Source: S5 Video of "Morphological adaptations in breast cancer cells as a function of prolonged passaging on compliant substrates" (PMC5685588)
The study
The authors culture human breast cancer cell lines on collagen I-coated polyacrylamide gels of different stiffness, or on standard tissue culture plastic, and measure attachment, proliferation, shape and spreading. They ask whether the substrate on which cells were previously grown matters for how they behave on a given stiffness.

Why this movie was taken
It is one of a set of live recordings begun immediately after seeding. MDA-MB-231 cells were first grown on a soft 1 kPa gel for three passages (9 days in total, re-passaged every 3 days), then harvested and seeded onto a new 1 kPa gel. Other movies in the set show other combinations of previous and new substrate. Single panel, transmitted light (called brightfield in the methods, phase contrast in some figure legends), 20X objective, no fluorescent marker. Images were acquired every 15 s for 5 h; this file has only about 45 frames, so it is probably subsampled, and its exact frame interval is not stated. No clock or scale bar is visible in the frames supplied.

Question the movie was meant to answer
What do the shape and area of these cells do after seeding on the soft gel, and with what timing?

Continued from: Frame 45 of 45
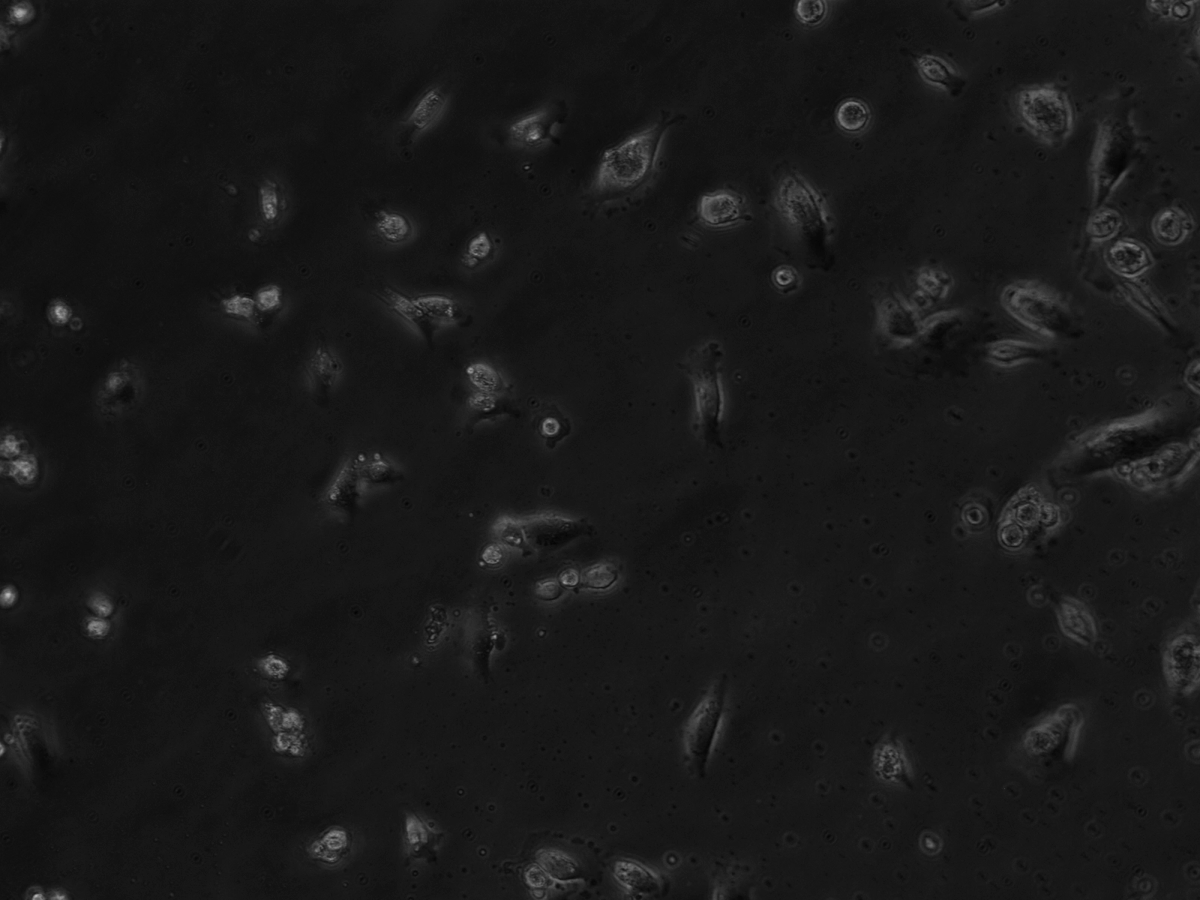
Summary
MDA-MB-231 cells probably spread when integrins grip the collagen-coated gel and actin pushes the membrane out, and recoil when myosin tension outpulls those adhesions. No molecule was labelled, so this mechanism is inferred. Times are frame numbers; if the file spans the full 5 h, one frame is roughly 7 min.

At frame 1 nearly all cells are round. By frame 3 a few have flattened, including one very large cell on the right, and by frame 9 some are triangles or spindles. Around frame 17 several carry broad lamellae. Cells then alternate between spreading and recoil, out of step with their neighbours and without a field-wide contraction or recovery. The largest lamella is broadest around frames 33–37. Its apparent loss at frame 38 coincides with a focus shift; it is still broad at frame 42 and narrows by frame 45. By the end more cells are spread or elongated than at seeding, but round and compact cells remain. Contacts form and break throughout. One round cell in the lower left probably divides around frame 35 and ends as two bodies; without labelled nuclei this is not proved.

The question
The movie answers this in part. Cells on the soft gel go from round to a mixed population of round, oval, spindle, triangular and fan-shaped cells. The first spreading appears by frames 2–3, polarised shapes by frame 9 and broad lamellae by frame 17. The area covered by outlined cells rises early, to about 1.4 times its starting value by frames 8–10, then slowly to about 1.5–1.6 times by frames 33–45. Individual cells still gain and lose area, and some are only starting to spread at frame 45.

These values are approximate: thin lamellae are partly missed, touching cells are outlined together, cells come and go, and focus changes several times. There is no scale bar or confirmed interval, so area in µm² and exact timing are not answered.

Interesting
1. Prior culture seems to matter. In the companion movie of cells taken from plastic to a 1 kPa gel, most cells stay round and gather into clusters, whereas these soft-adapted cells spread. They also change shape often: about 6% of linked one-frame steps change cell length by more than about a quarter, against about 1% for cells taken from plastic to 1 kPa and 3% for cells on plastic. Large shortenings (29) and lengthenings (34) are about equally common, so recoil is not generally faster than spreading. Fairly sure of the contrast, unsure of its cause, because each condition is one field and frame intervals may differ. Test: replicate gels from one batch, image paxillin and traction forces at 15 s, with and without blebbistatin.

2. The broadest sheets form on the right, while many cells on the left stay small and bright. Between frames 1–2 and 33–37, at similar focus, the median outlined area on the right rises by about 70% and on the left much less. Collagen density, gel properties or cell size (perhaps polyploidy) could differ. Low confidence, because the two sides do not come into focus together. Test: map stiffness by AFM and collagen by immunostaining, label DNA, and refocus at each position.

3. A thin spindle right of centre keeps its polarity from about frame 7 to frame 41 while its neighbours recoil, then shortens and stays short. This suggests long-lived differences between cells in adhesion or contractility. Moderately sure of its persistence. Test: track labelled cells continuously, compare their adhesion lifetimes and myosin activity, then reseed sorted cells to see whether the behaviour is retained.

